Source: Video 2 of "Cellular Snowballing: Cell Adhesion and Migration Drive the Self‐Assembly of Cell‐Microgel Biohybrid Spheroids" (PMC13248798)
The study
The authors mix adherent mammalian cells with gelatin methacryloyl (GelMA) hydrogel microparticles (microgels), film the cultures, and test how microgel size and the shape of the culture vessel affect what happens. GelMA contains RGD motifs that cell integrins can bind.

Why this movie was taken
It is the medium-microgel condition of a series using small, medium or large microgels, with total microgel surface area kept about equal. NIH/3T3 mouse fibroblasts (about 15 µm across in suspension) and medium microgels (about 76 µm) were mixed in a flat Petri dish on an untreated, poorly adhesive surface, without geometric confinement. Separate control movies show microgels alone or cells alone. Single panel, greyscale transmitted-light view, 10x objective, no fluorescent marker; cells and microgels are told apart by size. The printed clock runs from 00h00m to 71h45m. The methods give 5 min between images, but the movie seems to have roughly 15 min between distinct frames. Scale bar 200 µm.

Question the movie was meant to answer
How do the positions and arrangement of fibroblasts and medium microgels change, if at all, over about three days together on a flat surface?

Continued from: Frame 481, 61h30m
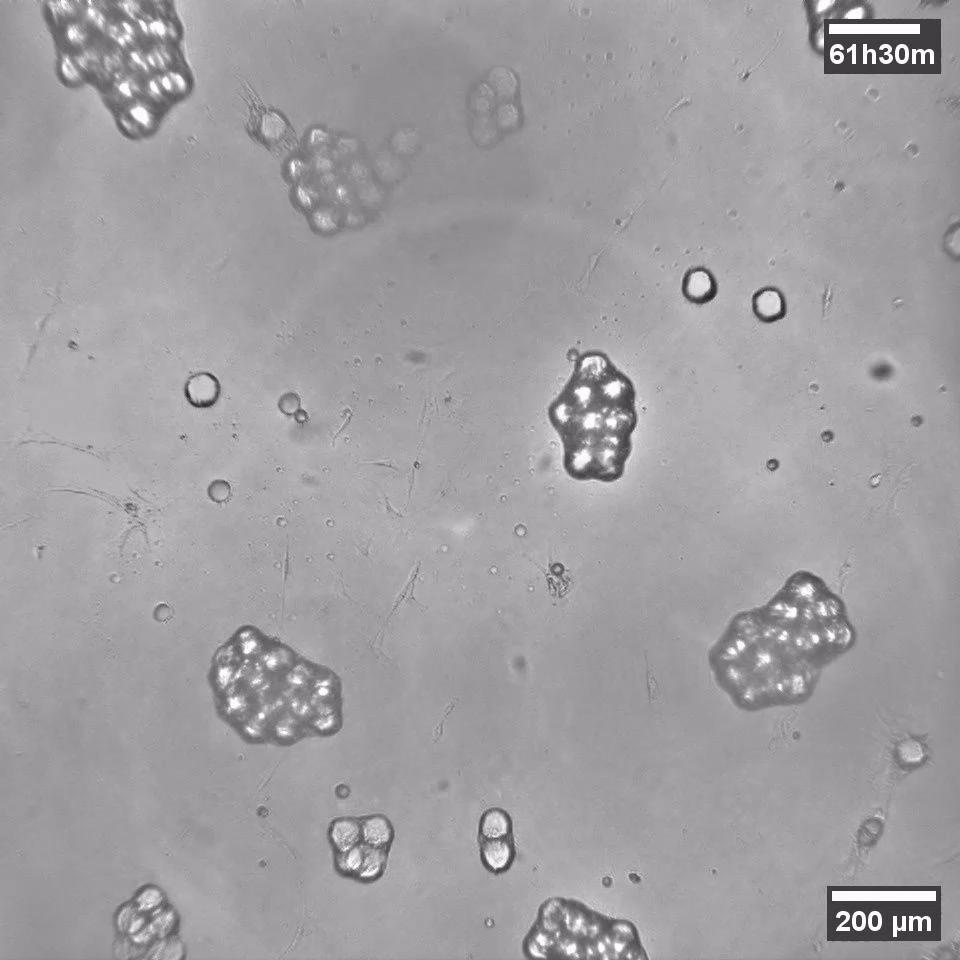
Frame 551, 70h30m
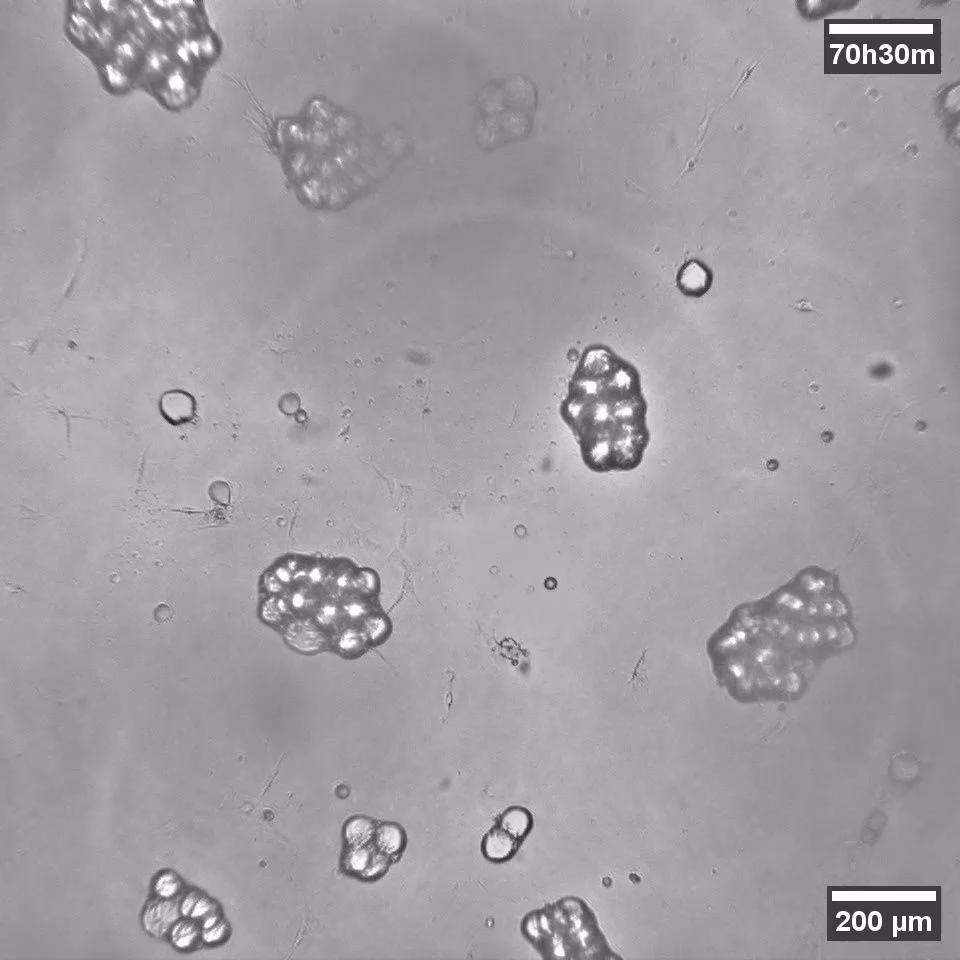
The fibroblasts are pulling gels into existing aggregates, and probably onto dish-attached cells. At upper left, the process-bearing gel is no longer separate: it touches the compact aggregate by about 62h30m and then blends into its edge, where the processes now emerge. This follows hours of visible bridging, so cell-driven capture is likely. On the opposite side the upper pair has also joined, its inner gel sinking into the aggregate's outline so that only the outer one stands out as a tail. At lower right, the gel and rough-edged body close from about 170 to 125 µm. The tapered body, after staying nearly put until 65h55m, rolls and moves about 180 µm to meet a branched fibroblast. Traction would explain that direction, but flow could have contributed.

Dish fibroblasts also seek out gels. On the left, a branched cell apparently crawls about 160 µm to a small pale sphere, probably a gel fragment, which becomes drawn to a point from about 68h40m as if tugged.

The granular fibroblast below the central aggregate re-spreads by about 63h30m, then crawls away, leaving the round body behind. The cell was therefore alive, and that body was separate from it.

One smooth gel leaves its partner, with a jump after 64h25m, confirming that no secure bond formed.

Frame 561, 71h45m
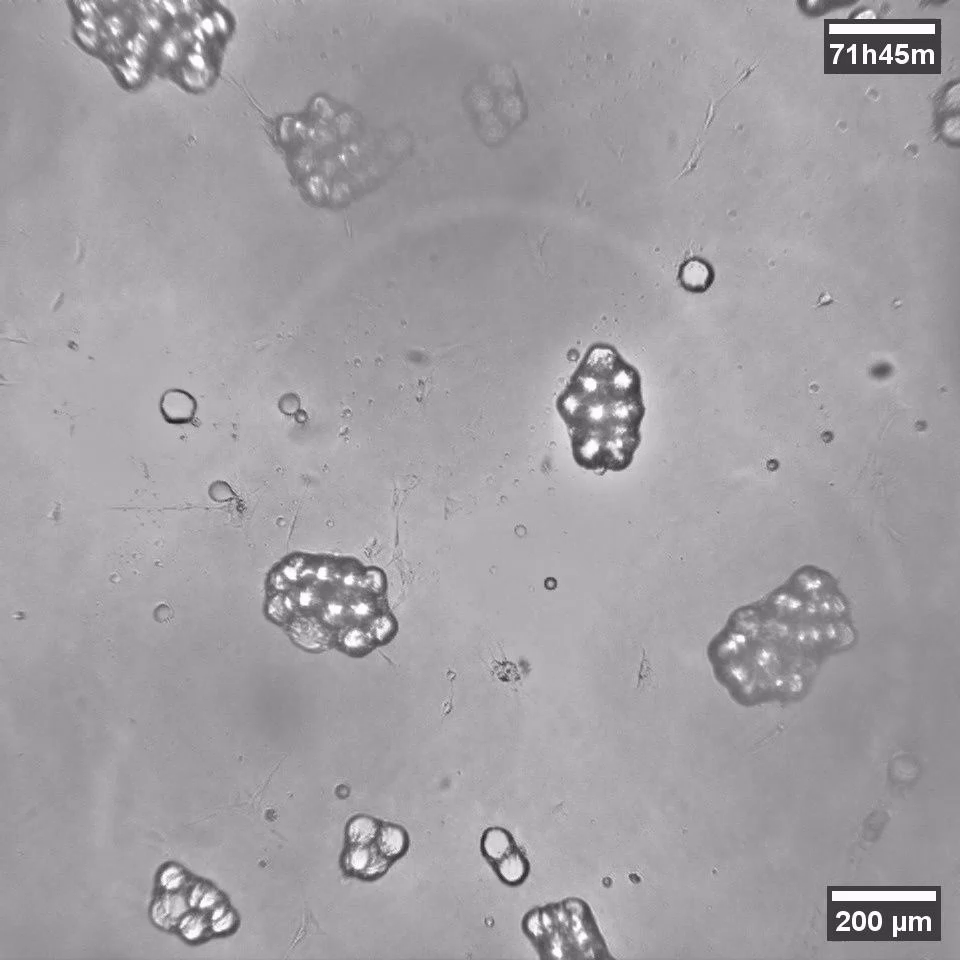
Fibroblasts are still handling gel material locally, but no aggregates fuse or break as the movie ends. On the left, the branched cell's body shifts about 40 µm around the pale sphere, mostly after 71h00m. The sphere's pointed tip swings with it, strengthening the case that the cell is attached and tugging.

At upper left, the captured gel's fan of processes narrows toward one straight strand reaching the corner of the large aggregate, which has moved slightly nearer. This may be a new bridge, though neither pulling nor firm attachment is shown. The branched fibroblast beside the former tapered body keeps contact while extending upward. The granular cell crawls about 35 µm.

The bottom pair turns back and forth, then swings about 130° clockwise after 70h50m without separating. Cell material is visible at its waist, so the bond between the gels is probably cellular, and those cells may also turn the pair against a loose grip on the dish.

After three days, most visible gels sit in compact aggregates. Gels of this size without cells do not move at all over the same time in the matching control, so the cells are the likely cause, by adhesion, crawling and contraction. Flow may still help to shift or roll large loosened masses. Several aggregates and single gels remain apart, so assembly is local and incomplete.

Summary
Fibroblasts turn loose microgels into compact aggregates, probably by binding RGD through integrins, bridging neighbouring gels and pulling with actomyosin. At 00h00m the cells are round and most gels stand apart. By 03h20m many cells have elongated, clumped or appeared as bumps on gels, and by 06h40m gels form pairs, clusters and chains. Until about 41h, groups join, sometimes separate, fold and tighten: the left-hand groups part by 26h05m, still joined by thin cell strands, and form one mass by 29h00m; the central tail folds between 37h05m and 38h10m. Later joining is rarer: at upper left a compact aggregate takes in a process-bearing gel and the upper pair by 70h30m. The right-hand aggregate shortens from about 500 µm (34h55m) to 300 µm (about 50h) and then holds that length, whereas many other late changes are rolling or turning. Dish-attached fibroblasts crawl, tether and probably haul gels. At 71h45m several compact aggregates remain separate.

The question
Yes: the arrangement changes greatly. Scattered gels and single cells (00h00m) become chains and clusters (06h40m–14h45m), then fewer, denser aggregates (30h40m, 41h50m) that stay apart on the open surface (60h55m, 71h45m). Most visible gels end in groups, but a few singles and the bottom pair remain, and few loose fibroblasts are left on the dish. The companion controls point to the cells as the cause: medium gels without cells stay within a few micrometres of their starting places for 71h45m, while fibroblasts without gels spread on the dish within hours, draw into networks by about 15h and pack into dense spheroids from about 34h. Folding, bridging strands and processes beside moving gels fit traction. What remains open is the share of crawling, contraction, tether release and flow acting on large loosened aggregates; rolling and traffic across the field's edge also complicate measurement, and nothing here reports myosin activity or integrin binding.

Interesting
1. Some smooth gels escape capture for three days. One stays put even when an aggregate's arm sweeps over it (about 32h20m–32h40m), then comes loose after about 45h30m and travels about 170 µm to meet a dish fibroblast. It may first grip the dish firmly and carry too few cells to form bridges. The event is clear, the reason moderately sure at best; label cells and matrix, count cells per gel, and compare pre-seeded with bare gels in contact tests.

2. Compaction stalls before aggregates become round: the right-hand one keeps a length near 300 µm and a lobed outline from about 50h to 71h45m. Tightly packed gels may resist further contraction, traction may weaken, or anchorage may hold the ends. The plateau is clear, the cause uncertain; add blebbistatin or cut bridges by laser and measure recoil, with three-dimensional imaging.

3. Dish-attached fibroblasts may act as both anchors and winches. At lower right, a process-bearing gel moves steadily toward a stationary rough-edged body along a thin process, closing from about 270 to 125 µm between 47h45m and 70h30m; a single gel jumps about 80 µm near 28h20m as its far-side processes let go; and a pale sphere is drawn to a point whose tip follows a cell by 71h45m. Fairly sure for all three, although force is not measured. Test with traction microscopy, process ablation and a truly non-adhesive dish.

